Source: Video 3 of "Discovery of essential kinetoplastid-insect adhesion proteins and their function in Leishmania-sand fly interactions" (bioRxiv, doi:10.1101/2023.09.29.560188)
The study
Leishmania parasites swim as promastigotes, and some become haptomonads, a form attached by a modified flagellum to the stomodeal valve of the sand fly, or to glass or plastic in culture. The authors compared proteins of attached and unattached flagella, tagged candidates with a fluorescent protein, and followed three of them, called KIAP1, KIAP2 and KIAP3.

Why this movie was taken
It is part of the time-lapse series following each tagged protein while a cell attaches in vitro. Live Leishmania mexicana carry KIAP2 endogenously tagged at its C-terminus with mNeonGreen (green, shows where KIAP2 is); there is no gene deletion and no second fluorescent marker. Grey is the transmitted-light image, overlaid with green in a single panel. Cells were grown 12 h in a glass-bottom dish, washed, and filmed by confocal microscopy at 28°C with 5% CO2. The movie covers about 15 min of the initial phase of attachment, played at 100x. There is no printed clock. Scale bar 5 µm.

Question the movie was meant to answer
Where is KIAP2 while a cell begins to attach to glass, does its distribution change, and how do the flagellum and cell body move?

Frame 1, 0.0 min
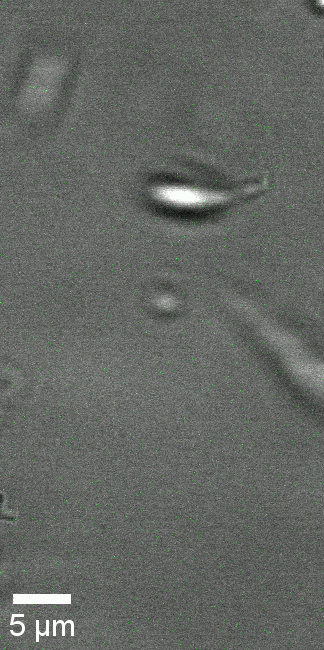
Leishmania promastigotes swim with a single flagellum that emerges from a pocket at the anterior end of the cell, where the axoneme's beat pulls the body along. To become a haptomonad, the cell converts this motor into an anchor. Electron microscopy of attached forms in sand flies and in culture shows a shortened, widened flagellum whose membrane is pressed against the surface over a dense, filament-backed plaque, somewhat like a hemidesmosome. The movie asks where KIAP2, expressed from its own locus with an mNeonGreen tag, sits as this anchor begins to form, and whether it is already in place or gathers at the contact.

The central parasite has a compact body about 7 µm long and a thin process extending roughly 3 µm from its tapered end, probably the flagellum, with a small structure at its tip that could be an early contact with the glass. A single frame cannot show whether the cell is tethered or still swimming. KIAP2 has no detectable accumulation on the body or process; the scattered specks also cover empty medium, so they are detector noise. KIAP2 could be scarce, diffuse or outside the focal plane. Blurred neighbouring bodies, probably other parasites, lie above the focal plane, or at least away from it.

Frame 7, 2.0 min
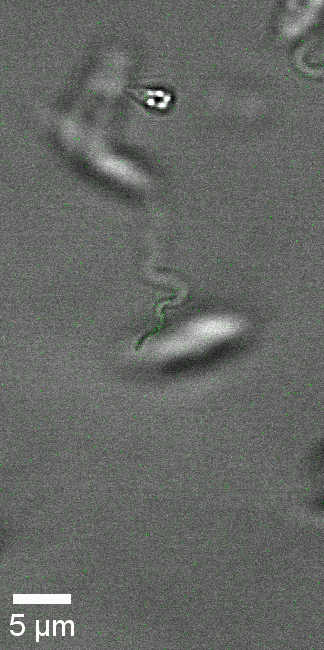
A parasite has begun to attach by the far end of its flagellum. From about 1.0 min the tip holds one position on the glass within roughly 0.5 µm, while the rest of the flagellum swings, straightens and buckles around it. The sharply focused distal stretch, little more than a spot at 1.0 min, is about 3 µm long by 1.3 min. It lies close to the glass but pivots freely about the tip, so the hold is probably confined to a small region at the end rather than spread along the membrane. The axoneme probably still beats, although drag from the tethered body could also bend it. The flagellum appears to lead up to a blurred body over 10 µm away; the nearer blurred body is probably a passing swimmer.

KIAP2 is now faintly detectable along the distal flagellum, without a distinct focus at the tip. A passing cell at 1.3 min has a much brighter KIAP2 patch at its blunt, probably anterior, end, so levels or arrangement differ between cells. The parasite that was central at 0.0 min did not keep its place, so its tip was not a lasting contact.

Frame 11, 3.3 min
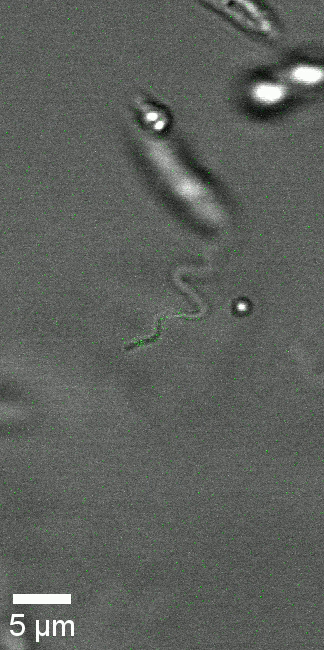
The parasite is held at one fixed place on the glass, and its flagellum has started to push past that place. The tip now projects about 1.4 µm beyond the site where it first held, up from about 0.6 µm at 2.0 min, while the rest of the cell swings around it. At 3.0 min the slender body, about 15 µm long, comes into focus and the flagellum can be followed from its anterior end to the glass, tracing to about 22–23 µm and confirming which cell is attaching. The flagellum alternates between stretched and deeply buckled, so the body sits between roughly 17 and 13 µm from the tip. With one point held, a still-beating axoneme would probably pull the cell against its own anchor.

KIAP2 is gathering at the held place. A faint focus stays there from about 2.7 min, within about 0.3 µm, while the flagellum on either side changes angle, and it roughly doubles between 2.3 and 3.3 min. The rest of the distal flagellum carries only weak signal. At 3.0 min KIAP2 also appears where the flagellum leaves the body, perhaps a pool at the flagellar pocket or base; a neighbouring cell shows similar signal beside its flagellum-like processes at 2.7 min. Its absence from the base at 3.3 min may only reflect lost focus.

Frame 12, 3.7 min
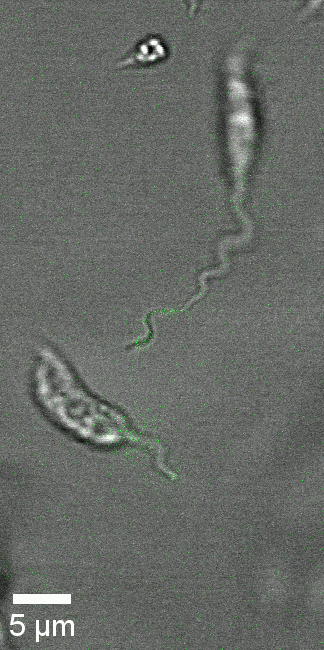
The parasite stays anchored about 1.3 µm behind its flagellar tip, while its body swings away and the flagellum lengthens from a deep fold into a train of shallower bends. The anterior end of the body is now about 17 µm from the tip, up from about 13 µm. Repeated bends suggest an axoneme that still beats, although drag on the body could also produce them.

The distal 5 µm or so has kept a similar kinked shape, but its middle has moved sideways by nearly 1 µm while the anchor has not. This suggests one small contact rather than a longer adhered strip, although two frames are little to go on.

KIAP2 keeps a weak focus at that contact, slightly stronger than at 3.3 min, and also follows the distal stretch until the flagellum probably rises out of focus. A weak excess near the flagellar base fits a pool there.

A neighbour now in focus carries KIAP2 around its flagellar exit and along its roughly 5 µm flagellum. Whether it is attached is unknown.

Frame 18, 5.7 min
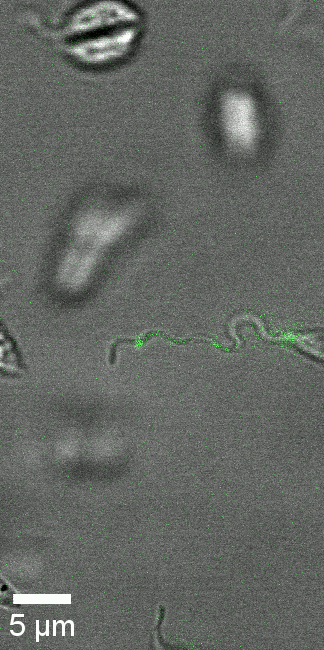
The parasite is feeding its flagellum outward through a fixed contact while KIAP2 builds up there. The KIAP2 focus stays within about 0.5 µm while the body swings widely around it, and its total signal roughly doubles between 3.7 and 5.7 min. Meanwhile the free end beyond it grows from about 1.5 µm at 4.0 min to 1.8–2 at 4.3–5.0, about 3 at 5.3 and nearly 4 at 5.7 min, where it hooks sideways without shifting the anchor. The tip is sharply focused throughout, so this is probably true sliding past the contact rather than a hidden end coming into view. The gradual gain of KIAP2 in an equally focused stretch argues for recruitment to the contact, although some could be flagellum settling into the confocal plane.

At 5.7 min the anterior body lies nearer the glass, with a second KIAP2 accumulation at its flagellar exit. Loosely swimming neighbours also show basal signal, so this pool probably does not require attachment. The neighbour noted at 3.7 min lost its place by 4.0 min and was not stably attached.

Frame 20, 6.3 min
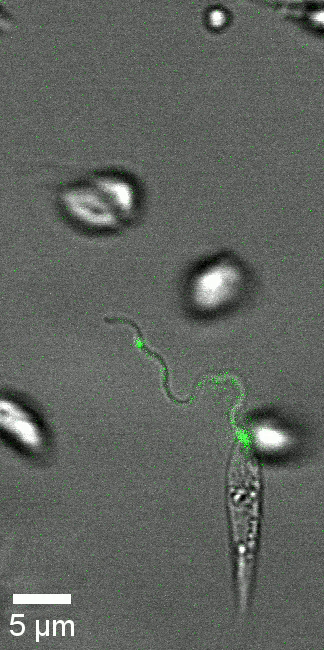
The parasite keeps its grip at one small KIAP2-rich site and pivots around it. The focus moves less than about 0.3 µm while the body sweeps through roughly 40° and comes wholly into focus, still about 16 µm long and tapered. The flagellum turns on both sides of the focus, so the contact probably remains point-like rather than a long adhered strip.

The free end beyond the anchor swings to the other side and traces to about 4.3 µm, up from nearly 4; the change is close to tracing error, so sliding may be continuing slowly. Its axoneme may still beat, although pivoting or jostling by a passing swimmer at 6.0 min could also move it.

This sharply focused free end carries little KIAP2, which strengthens the case that the protein is locally enriched at the contact rather than simply in the focal plane there. KIAP2 also stays weakly along the flagellum and forms a bright pool where it leaves the body. That pool looks stronger now, but better focus may explain the gain.

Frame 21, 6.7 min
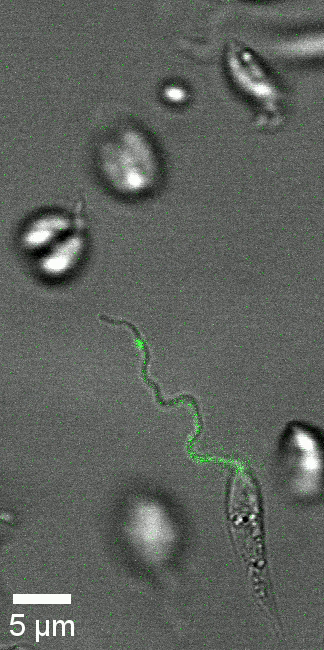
The parasite holds the same KIAP2-rich anchor while its body backs about 2 µm away, so the contact withstands whatever pull this movement puts on it. The focus shifts by less than about 0.2 µm, whereas the flagellar exit goes from roughly 12 to 14 µm away. The flagellum accommodates this by unfolding its deep loop into shallower bends: its traced length from anchor to body stays near 17 µm. The free end traces to about 4.6 µm, perhaps 0.3 µm more than 20 s earlier, which fits slow sliding through the contact but is within tracing error. There is no measurable shortening, although attached forms elsewhere have a short flagellum. An active beat or passive drag could have rearranged the bends.

KIAP2 remains concentrated at the anchor and is now visible more continuously along the flagellum, especially its last stretch before the body. The pool at the flagellar exit looks weaker and more diffuse. Protein might have moved outward from it, but a small tilt through the confocal plane explains both changes equally well, so the earlier apparent gain there was probably not lasting accumulation.

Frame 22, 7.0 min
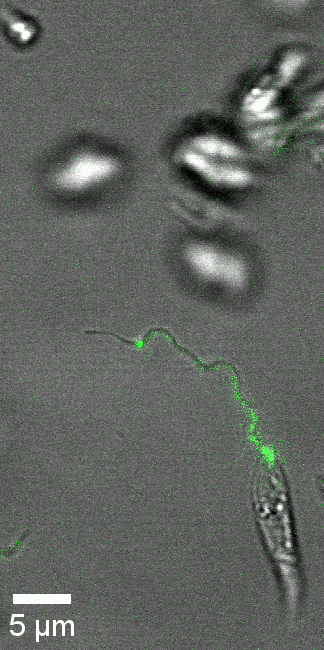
The parasite keeps its single KIAP2-rich anchor while the flagellum turns sharply around it. The focus moves less than about 0.2 µm, yet the stretch just behind it swings through roughly 100° and the free end tilts to a new angle. That is further evidence for a small, pivoting contact rather than a long adhered strip. The body swings by only about 10°, its flagellar exit now just over 14 µm from the anchor. The flagellum traces to about 17 µm behind the anchor and 5 µm beyond it. The free end has thus gained over 1 µm since 5.7 min, in small steps that each lie near tracing error but all point the same way, so slow sliding is likely. New bends near the anchor probably reflect beating, although drag remains possible.

KIAP2 is compact at the anchor, sparse on the well-focused free end, and bright again at the flagellar exit. The posterior body has blurred, so the cell has tilted. The pool's quick return favours focus over protein export as the reason it faded at 6.7 min.

Surrounding parasites have all changed place, so none looks stably attached.

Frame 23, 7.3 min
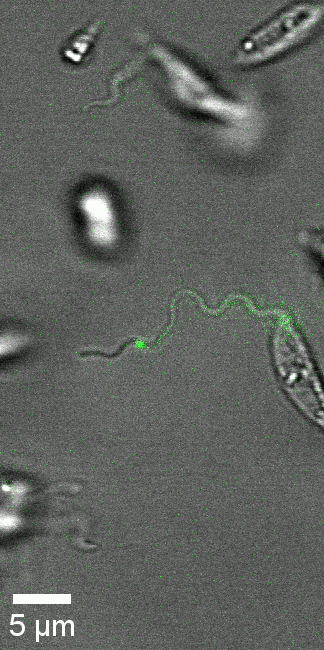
The tethered parasite swings its body about 12 µm sideways in roughly 20 s, yet the KIAP2-rich anchor shifts by less than about 0.2 µm. The flagellar exit is now nearly 13 µm from the anchor, down from about 15 µm. The flagellum takes up this slack as a train of fairly regular bends, its traced length still near 18 µm. That regularity favours an active axonemal beat over simple drag, although one frame cannot show the wave travelling. The free end now measures 5–6 µm, slightly longer than before; this could be slight slippage, but better focus or tracing error could also account for it.

KIAP2 stays compact at the anchor, sparse on the free end and weak along the rest of the flagellum. The pool at the flagellar exit has dimmed again; the proximal flagellum also changes from dark to light contrast, so a shift in height probably explains this rather than protein loss.

The surrounding parasites have again changed place, and the flagella visible on some show no clear KIAP2 focus.

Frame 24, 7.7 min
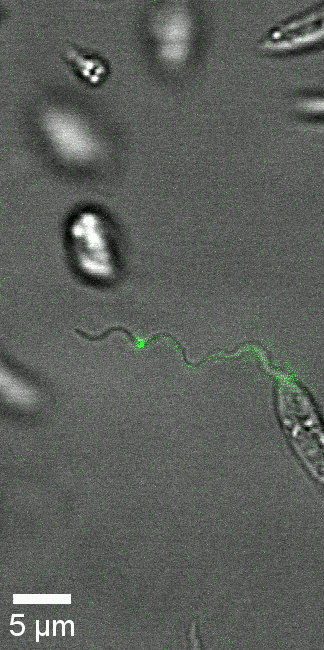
The parasite keeps pivoting on its KIAP2-rich anchor: the focus shifts by less than about 0.2 µm while the anterior body swings about 5 µm, staying nearly 13 µm away. The free flagellar end, which is not loaded by the body, again carries new bends, favouring an axoneme that still beats on both sides of the contact.

The free end now traces to about 6.3 µm, up from about 4.6 µm at 6.7 min, while the stretch behind the anchor has fallen from 17–18 to 15–16 µm. These opposite changes, with no measurable change in the total, make slippage toward the body likely, although the blurred proximal flagellum limits the tracing. If so, KIAP2 stays with the surface contact while the axoneme shifts past it.

KIAP2 remains sparse on the free end. Its signal at the flagellar exit and proximal flagellum looks more diffuse, probably because this region has moved or lifted from focus.

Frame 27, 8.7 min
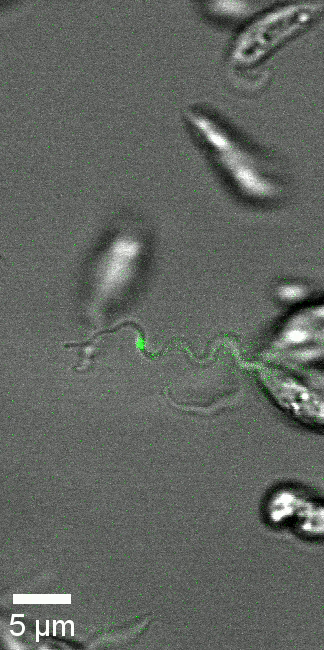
The parasite appears to be feeding its flagellum through a fixed, KIAP2-rich contact, bringing its body closer to the glass attachment. The anchor shifts by less than about 0.2 µm, while the free end traces to 8–8.5 µm at 8.3 and 8.7 min, up from 6.5, and the stretch behind it falls from about 16 to 14–15 µm. Their sum stays near 22–23 µm, which strengthens the case for slippage over shortening. Bends on both sides suggest that axonemal beating could drive it, with KIAP2 and its membrane contact staying put.

KIAP2 remains compact at the anchor, perhaps slightly larger, and scarce on the free end. It also brightens at the flagellar exit and a nearby bend at 8.0 min, then varies with focus.

A two-bodied, biflagellate parasite, probably dividing, passes over the free end at 8.0 min without displacing the anchor. At 8.7 min another body overlaps the tethered one; 20 s is too short for this to be its own division.

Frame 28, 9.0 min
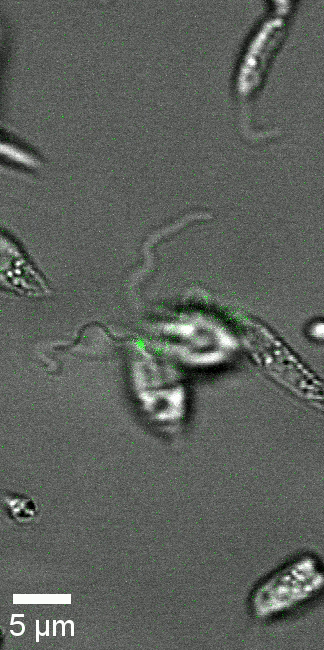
The parasite keeps its KIAP2-rich anchor within about 0.2 µm of its place, although two blurred swimmers now lie over or beside it. The free end beyond the anchor traces to about 9 µm, up from just over 8 at 8.7 min, so the flagellum has probably slipped a little farther through the contact. A pale filament near its tip is a separate, out-of-focus object, probably another parasite's flagellum, and the stretch behind the anchor is too hidden to check for matching loss. The free end has new bends, consistent with continued axonemal beating, though crowding cells could also push it. The tethered body has rotated, and its anterior end lies about 9 µm from the anchor.

KIAP2 remains scarce on the free end. Its focus looks somewhat weaker, with diffuse signal toward the overlapping cells; a small change in focus is likelier than dispersal. Signal persists near the probable flagellar exit. The second body seen at 8.7 min no longer lies alongside, supporting a passing neighbour, and the long flagellum now arching away from the anchor carries no KIAP2 focus and probably belongs to a swimmer.

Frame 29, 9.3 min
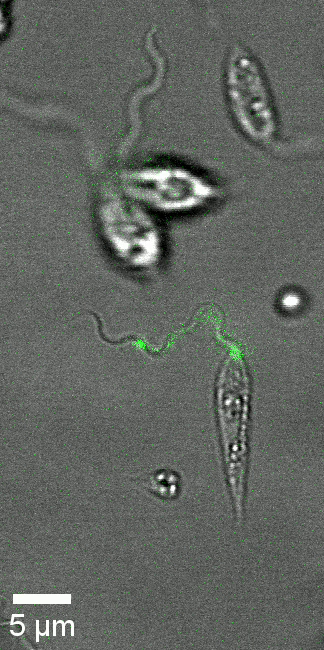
The parasite stays fixed at its KIAP2-rich anchor, within about 0.2 µm, while its body swings by roughly 40° and its flagellar exit lies just over 8 µm away. The flagellum behind the anchor is now traceable and measures about 12–13 µm, down from 14–15 at 8.7 min, so more of it has probably slipped through the contact. The free end traces to only 6–7 µm, but its tip fades from focus, so this is a minimum rather than evidence of retraction.

KIAP2 is sharply polarised: strong at the anchor and flagellar exit, continuous between them even through a defocused bend, and nearly absent beyond the anchor. Focus alone explains this poorly; perhaps the contact captures KIAP2 as the flagellum passes. The focus has regained its strength, so the dimming at 9.0 min was not dispersal.

The two overlapping swimmers left together, still joined anteriorly with two flagella, so they are probably one dividing parasite.

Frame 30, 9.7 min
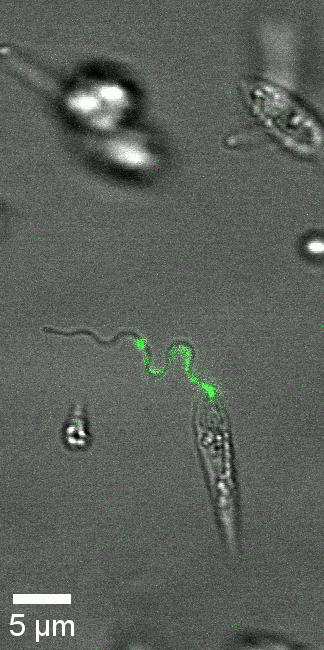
The parasite stays fixed at its KIAP2-rich anchor, which moves less than about 0.2 µm, while its flagellar exit swings some 4 µm and ends about 7 µm away. With the free end wholly in focus, it traces to about 9 µm, so the shorter value at 9.3 min was indeed a minimum. The stretch behind the anchor is about 11–12 µm, roughly what it was at 9.3 min. Their sum, 20–21 µm, is close to earlier totals, so the flagellum has mainly slipped through the contact rather than shortened. New bends lie on both sides although the dividing neighbour has moved off, favouring axonemal beating over jostling.

KIAP2 now runs from the flagellar exit to the anchor and stops abruptly there, leaving a sharply focused free end almost without it, so a focus artefact is unlikely; the contact probably traps KIAP2 or blocks its passage outward. Between the two ends KIAP2 no longer coincides with the axoneme: it lies 0.1–0.2 µm toward the inside of both opposite bends, whereas up to 8.3 min it followed the flagellar line. KIAP2 may sit in a strand or membrane fold that cuts the corners, perhaps under tension, although displacement alone cannot show a pull.

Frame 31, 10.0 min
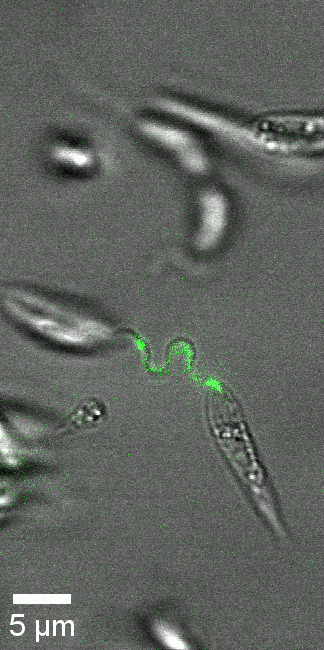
The parasite's flagellum between the KIAP2-rich anchor and the body has almost stopped changing shape. Its two bends keep nearly the same positions over 20 s while the body swings by about 15–20° and the flagellar exit moves less than 1 µm. A freely beating axoneme would rarely return to such a similar waveform, so beating there has probably slowed or the bends have stiffened. Extra points of membrane attachment are also possible, and two frames cannot separate these from coincidence.

The anchor again shifts less than about 0.2 µm, and the stretch behind it stays near 11–12 µm, giving no sign of further slippage. A passing parasite overlaps the free end, so its length and behaviour cannot be judged.

KIAP2 still runs from exit to anchor, brightest at both ends, and again lies on the inner side of both bends. Anything stretched between anchor and cell tip would take that inner path and could hold the bends, but the movie does not measure force. The anchor patch looks slightly elongated toward the body, but the change is close to the frame-to-frame variation.

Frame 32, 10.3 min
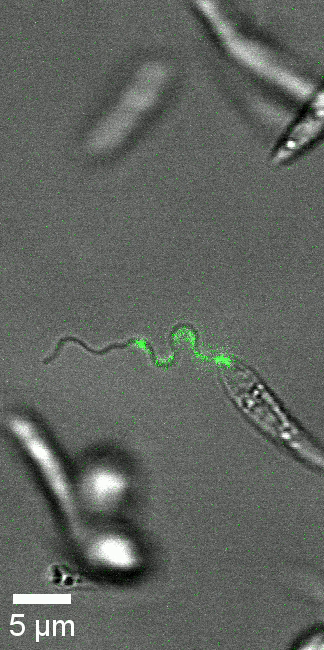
The parasite swings around its KIAP2-rich anchor with the anchored-side flagellum largely keeping its bent shape. The anchor shifts less than about 0.2 µm, while the nearest bends move about 1 µm and the flagellar exit about 2 µm. This stretch and the body all turn roughly 15–20° in the same direction. Displacement that grows with distance from the anchor argues against extra fixed points along these bends; slower beating or a stiffened waveform is more likely, though sparse frames could miss fast beats.

The free end, now clear of the passing parasite, traces to about 9.5 µm, against about 9 at 9.7 min, and the stretch behind the anchor stays near 11–12 µm. Slippage has therefore slowed markedly from its rate of nearly 2 µm per minute around 7–8.7 min, perhaps because the grip has tightened or the bends no longer pass the contact.

KIAP2 still stops at the anchor, leaving the well-focused free end almost without signal, and keeps to the inner side of both bends. Its patch has not lengthened further, and some of the broader signal inside the middle bend may be motion or defocus.

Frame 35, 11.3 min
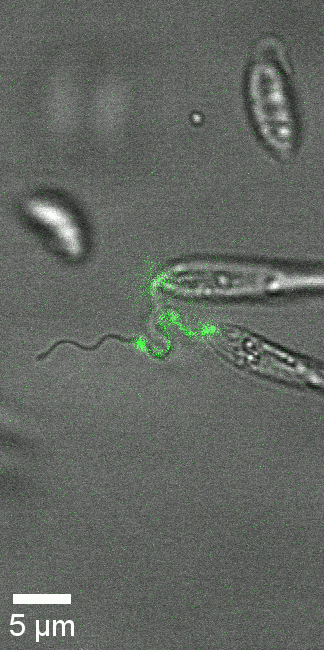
The parasite is drawing its body closer to its KIAP2-rich anchor, with the flagellar exit going from just over 7 to about 6 µm away while the anchor stays within about 0.2 µm. Its body swings some 20° one way by 11.0 min and about 45° back by 11.3 min; the free end turns and returns too, so the contact still pivots.

The flagellum behind the anchor keeps its basic two-bend shape throughout, supporting slowed beating or a stiffened waveform. It now traces to perhaps 10–11 µm, down from about 12, but the free end remains about 10 µm. Tighter folding therefore explains the approach at least as well as renewed slippage.

KIAP2 still stops sharply at the anchor. A neighbour alongside at 11.3 min carries KIAP2 at its own flagellar exit, and its flagellum appears to run over the tethered cell's bends. Signal there may be mixed, and one frame cannot show whether the neighbour is attaching, entangled or passing.

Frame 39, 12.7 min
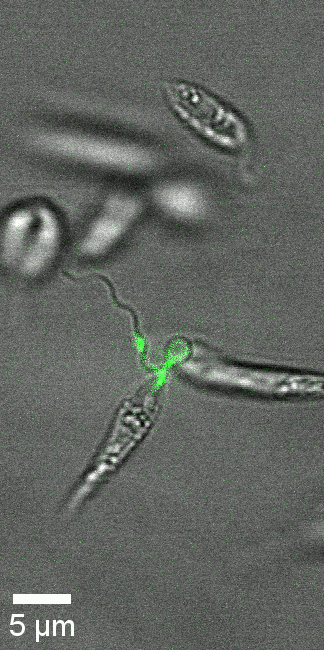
The parasite is folding its flagellum into a compact loop between the anchor and its body. The outer bend that has kept its place since about 9.7 min closes into a rounded loop about 2 µm across by 11.7 min and persists to 12.7 min, staying 3–4 µm from the anchor while shifting about 2 µm sideways. The flagellum can be followed around its rim, so this is a fold rather than a simple swelling, and a passing beat would probably not last this long. In other time-lapse work 7 of 10 attaching cells formed such a loop, which brings the body near the adhesion point (PMC10195081). KIAP2 lies inside the rim rather than on the axoneme, so a KIAP2-bearing strand or membrane may bridge the fold; whether it pulls the loop closed is unknown.

The flagellar exit stays about 6 µm from the anchor until 12.3 min, then comes to 3–4 µm. The free end reaches 10–11 µm, so this approach reflects folding more than slippage.

The anchor stays within about 0.2 µm, still pivoting as the body swings roughly 100°. Its KIAP2 patch looks longer along the flagellum at 12.3 and 12.7 min, perhaps an enlarging contact. The brightest spot at 12.7 min lies where the exit and loop overlap, so it need not be a second anchor. The 11.3 min neighbour left by 11.7 min and was only passing.

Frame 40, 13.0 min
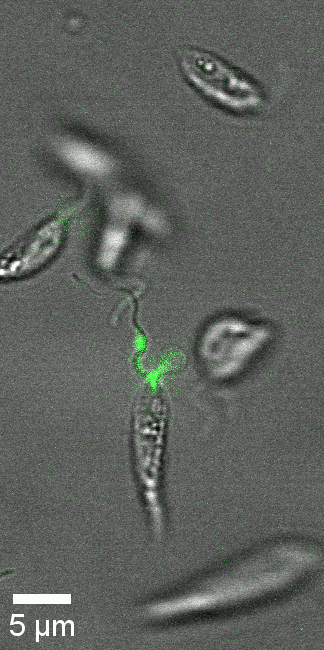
The parasite now swings about its own anterior end as well as around the anchor. Its posterior tip sweeps roughly 8 µm, turning the body about 40°, while the bright KIAP2 spot in front of the body, where the exit and the limbs of the loop meet, moves less than 1 µm. The folded flagellum is probably acting as a short, stiff tether; a second weak contact near the exit is possible, but two frames cannot establish it. The spot stays 3–4 µm from the anchor, so the close approach seen at 12.7 min persists.

The KIAP2-rich anchor remains within about 0.3 µm. Its patch is no longer than before but is broader and carries roughly a fifth more signal, so KIAP2 is probably still accumulating and the contact may be widening; display saturation limits how well its size can be judged. The loop still contains KIAP2 but has blurred, probably by moving or tilting out of focus. The free end bends sharply and carries almost no KIAP2; a pale filament crossing it prevents reliable tracing.

A neighbour shows weak KIAP2 at its flagellar exit and proximal flagellum, without an anchor-like focus.

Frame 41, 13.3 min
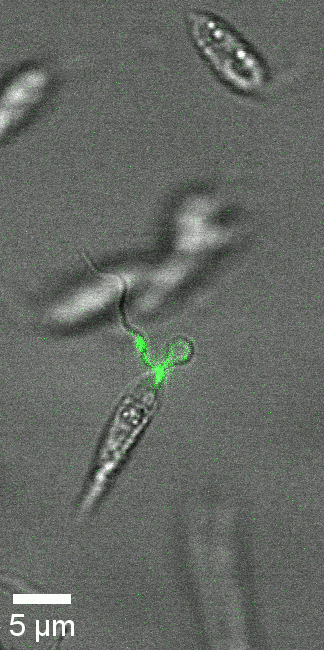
The parasite has its slack flagellum thrown into a closed loop between anchor and body, and this loop is now in focus. The dark flagellum forms the rim of a ring about 2 µm across, on a short neck whose limbs appear to meet just in front of the cell. Ring, neck and the run to the anchor add up to roughly 12–14 µm, close to the 10–12 µm traced behind the anchor earlier, so a folded flagellum is likelier than a membrane swelling. It also suggests that the body came closer without the flagellum shortening.

KIAP2 lies just within the rim and is strong from the neck to the anchor. Its brightest spot lies where the limbs meet, so overlap probably adds to it. This spot shifts only about 0.7 µm while the body swings some 30–35°, so the hinge there persists, held either by the loop's stiffness or by a second weak contact.

The anchor stays within about 0.2 µm and its KIAP2 patch remains broader than before the loop closed. The KIAP2-poor free end bends anew but remains about 9–10 µm long, giving no sign of further slippage, as blurred swimmers cross it.

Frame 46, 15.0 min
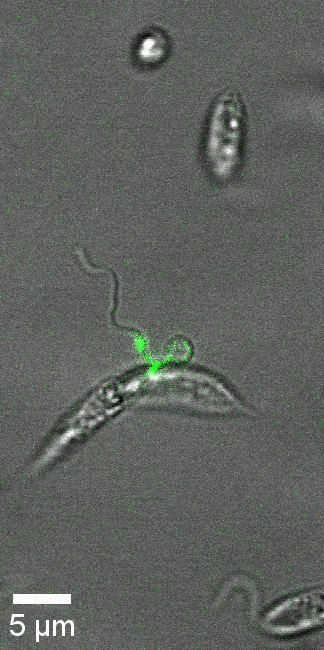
The parasite now holds its body only about 2–2.5 µm from the KIAP2-rich anchor, down from just over 3 µm at 13.3 min, with the slack flagellum still packed into the loop. The loop keeps its roughly 2 µm ring through changes of tilt and focus while the body swings up to about 75° in 20 s. Such persistence favours a locked or buckled axoneme over a beat. The free end, by contrast, keeps forming new bends, probably by beating, and stays about 11–11.5 µm long, so slippage has effectively stopped since 12.7 min.

The bright hinge shifts by up to 2 µm relative to the anchor, which moves less than about 0.3 µm. This weakens the second contact suggested at 13.0 and 13.3 min; the loop probably acts as the tether.

KIAP2 at the anchor now covers about twice the area it did at 9.7 min and carries at least half as much again in total, so the contact is still recruiting it, although saturation and nearby signal blur the exact size. It is also strong between anchor and hinge, follows the inside of the loop, and remains nearly absent beyond the contact. The second body at 15.0 min is probably a passing neighbour, not a division product. By the end, slippage and folding have brought the cell to its anchor without demonstrable flagellar shortening.

